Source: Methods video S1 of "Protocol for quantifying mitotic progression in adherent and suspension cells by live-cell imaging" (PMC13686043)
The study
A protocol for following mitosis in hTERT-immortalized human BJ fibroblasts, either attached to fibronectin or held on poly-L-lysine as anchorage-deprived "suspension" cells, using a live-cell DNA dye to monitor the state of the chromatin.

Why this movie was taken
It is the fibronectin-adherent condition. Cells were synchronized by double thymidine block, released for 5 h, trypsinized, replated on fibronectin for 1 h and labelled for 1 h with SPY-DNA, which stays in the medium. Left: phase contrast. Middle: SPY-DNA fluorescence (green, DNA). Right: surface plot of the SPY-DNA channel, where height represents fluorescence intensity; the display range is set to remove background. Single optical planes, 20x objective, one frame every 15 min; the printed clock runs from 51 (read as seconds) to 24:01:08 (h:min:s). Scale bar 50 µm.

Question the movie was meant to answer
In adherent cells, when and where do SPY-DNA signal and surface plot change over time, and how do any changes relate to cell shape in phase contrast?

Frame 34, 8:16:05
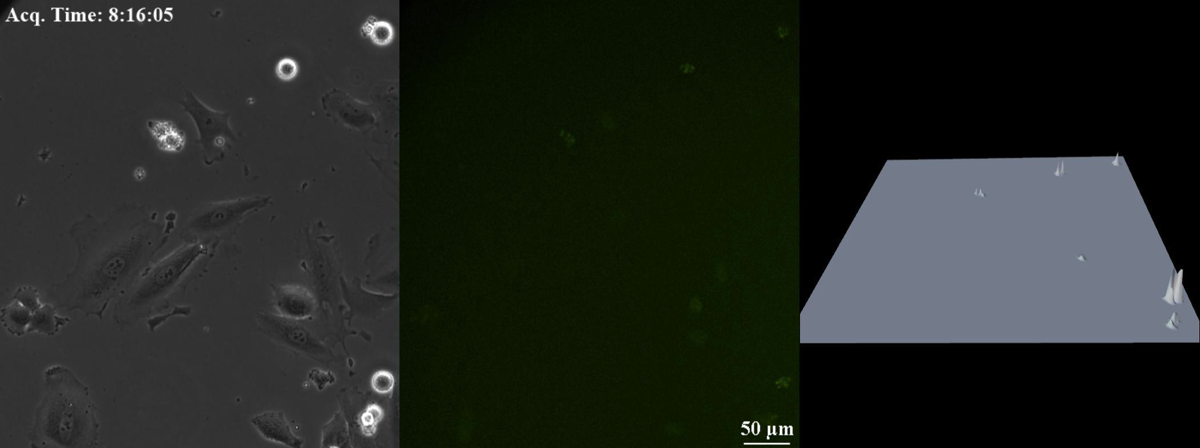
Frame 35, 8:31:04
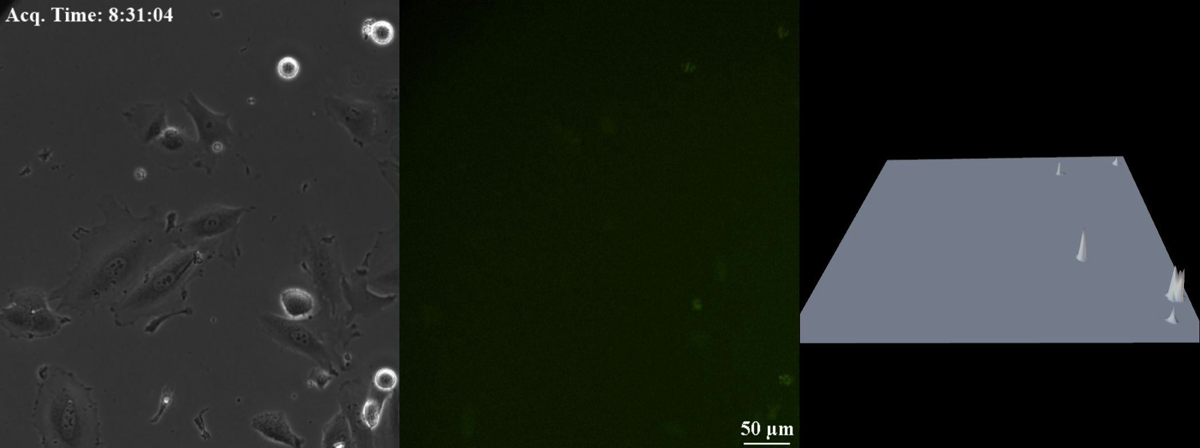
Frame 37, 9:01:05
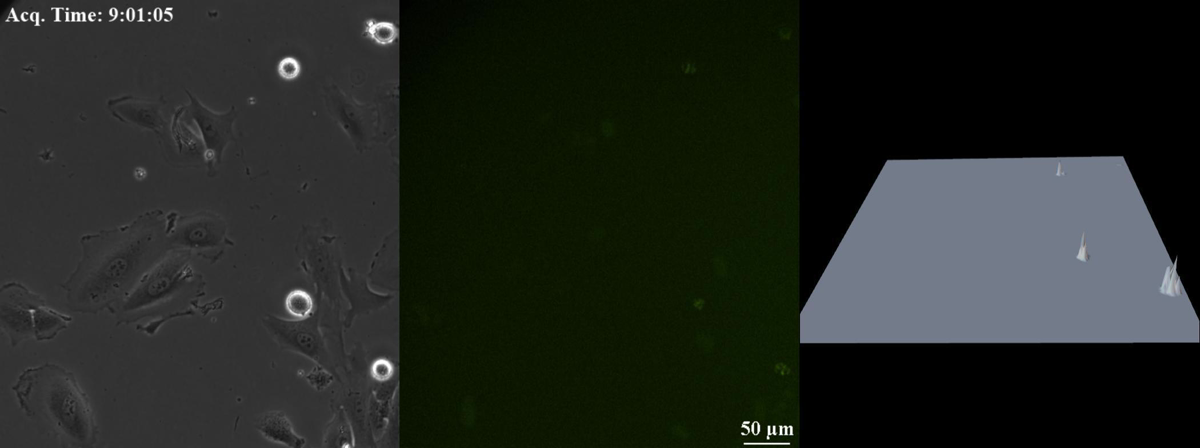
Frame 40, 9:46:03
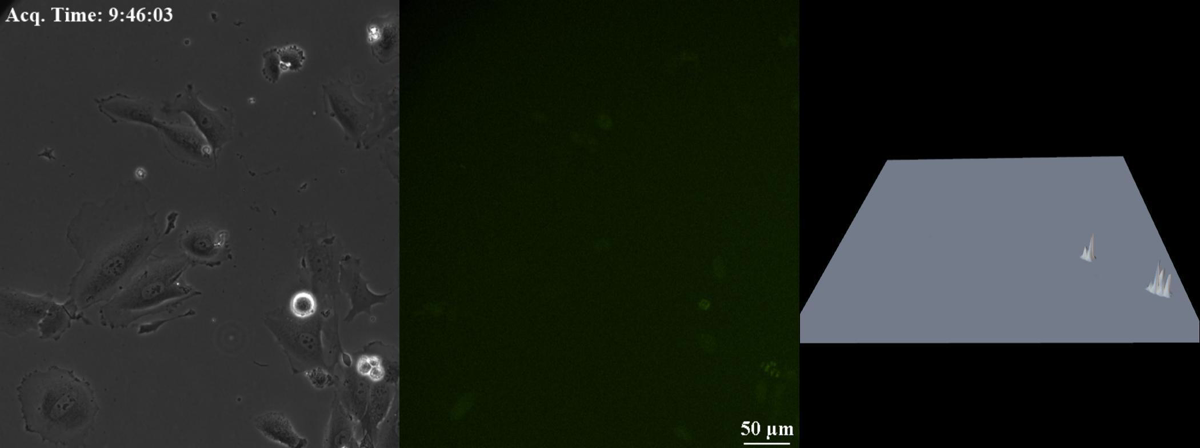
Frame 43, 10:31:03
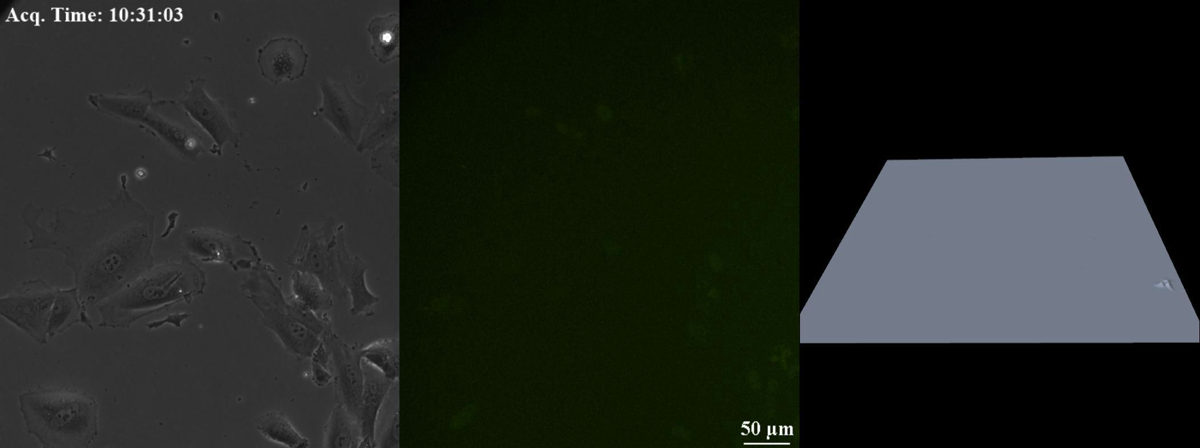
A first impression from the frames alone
In the adherent condition, most trackable mitoses end without two clean daughters and leave lobed or clumped nuclei. Seen: cell after cell rounds with a compact SPY-DNA peak, then blebs and respreads. Only two cells visibly give two bodies, with unequal chromatin, and several respread as one cell with clumped, ring-like or scattered DNA. Neighbours that did not divide keep oval nuclei with nucleoli. Established: attached fibroblasts normally segregate chromosomes and divide. Inference: something common to this preparation (replication stress from thymidine, replating in G2, or dye plus light) may disturb segregation. The adherent condition would then be an imperfect clean-division reference for suspension cells.

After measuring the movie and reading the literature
Reference fibroblast mitoses are misshapen and divide badly
In the one movie offered as the attached-cell example of mitosis, none of the six dividing fibroblasts that can be followed whole (and none of nine if three partly hidden ones are added) makes two equal daughters, and several show three- or four-armed chromosome figures instead of a single plate.

What cannot be tested comes first. There is no spindle marker, no second adherent field and no field without thymidine, replating, dye or light, so neither extra poles nor the cause can be shown.

An attached normal fibroblast should round up, line its chromosomes into one plate and split into two matching daughters. I followed every cell that rounds with condensed DNA. Six are fully in view and none does this. Adding three that are cut by the edge or lie under the scale bar gives none of nine. From one field, that still allows a true clean rate of up to about a third.

The failure shows earlier than the first reader said. Of eight cells with visible DNA, four have branched chromatin (A, C, D, F), two have rings or notched rings (G, H), one is clumped (B) and one is a bar that becomes a triangle (I). C, D and E then bulge into three lobes. For C and D, three or more spindle poles is the natural reading. The rest are weaker: a ring may be a plate seen end-on, I elongates at frame 79 as a normal cell would, and a simple shape score supports only C, D, F and H.

The outcomes agree. B and C give two cells with nuclei 3.3- and 3.7-fold unequal in area. A begins to cleave and re-merges; H ends as one cell with two unequal nuclei; G carries a cluster of small nuclei for about 14 hours. Neighbours that did not divide keep oval nuclei, although the nuclear shape score overlaps between the groups. Condensed time was 75-225 min, median 120.

Replication stress can cause multipolar spindles in non-cancer cells, though they usually resolve. A related dye plus light blocks segregation, but after a normal metaphase. Both remain candidates, with replating and pre-existing extra centrosomes. The suspension movie offers no scorable figures.

The paper arrows these cells as mitoses in Supplementary Figure 1 and plots only brightness. It states that segregation is not measured. I saw no mention of abnormal division in the text read, but the main figure images could not be opened. The axis of that plot fits 10 min per frame while the movie stamps 15, which would shorten times read from it by a third.

The observation therefore stands for this field; the first reader's suggested cause remains untested. Counting spindle poles with and without thymidine, replating and dye would decide.

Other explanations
1. Normal anaphase missed at 15-min sampling, or daughters overlapping or leaving. For: coarse sampling; F and D at the edge. Against: wide crops of A and H show one cell each; G followed about 14 h as one micronucleated cell. For the whole set 0.05; for F alone about 0.4.
2. Bipolar mitosis with lagging chromosomes and cytokinesis failure, rings being end-on plates. For: G, H, I and B could fit. Against: three lobes and branches in C, D, E. For most cells 0.2.
3. Hoechst-type dye plus light giving anaphase bridges as the sole cause. For: dye is never washed out. Against: published SiR-DNA cells reach a proper bipolar metaphase first; the dye here differs, so this is not decisive. 0.15.
4. Extra-centrosome/tetraploid cells. For: gives arms and lobes. Against: single nuclei beforehand; no two classes of integrated SPY, uncalibrated. 0.2.
5. Long mitosis first, then pole splitting or cohesion fatigue. For: A, G and H change over time. Against: C and D branched within one to three frames. 0.2 as contributor.
6. Focus, compression or display artefact. Against: phase agrees and neighbours look normal. 0.03.
7. Apoptosis. Against: all nine respread. 0.03.

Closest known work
Nearest opened: PMC6687892 (passages). Same: stressed non-cancer human cells (RPE1) with multipolar spindles, lagging DNA and micronuclei. Differs: aphidicolin, nearly all multipolar spindles transient, lagging DNA 4.5-10.7%; here the outcome is failed or unequal division in 9 of 9. 
PMC9030014 (opened, passages and Results): same lab, cells and scheme; adherent mitosis timed by intensity peaks; in nocodazole-released adherent cells over 70% at or past cytokinesis by 60 min and about 5% centrosome fragmentation. Its supplementary figure and movies were not seen. Differs: outcomes after thymidine/SPY-DNA not scored in the passages read.
PMC10509460 (opened, passages): SiR-DNA plus light, bridges after normal metaphase.
PMC10620154 (opened, passages): strong light prolongs mitosis and delays alignment.
Not opened, abstracts only: PMC10541884, PMC5962532, PMC5474744, PMC4891019, PMC6838936 (the last already warns that synchronization and fluorescence bring mitotic defects).
Left as new: only that this particular published adherent reference field contains no clean division among those scorable.

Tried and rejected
Numerical shape as proof: at a 40% threshold only C, D, F and H reach solidity 0.80 or less, so arm shape is a human reading of the gallery. Nuclear solidity after mitosis overlaps with neighbours. Integrated SPY as ploidy: uncalibrated. Suspension movie as control: no scorable figures in three cropped regions; many of its other bright spots were not examined, and its brightest late spots lie in the scale-bar region. Light dose: the first mitoses are already abnormal after about 24 exposures, no trend to use. Cells J and K not counted. Tubulin in S2A too small. Recheck of A, H and F in wide crops: A and H held, F stays limited by the edge.

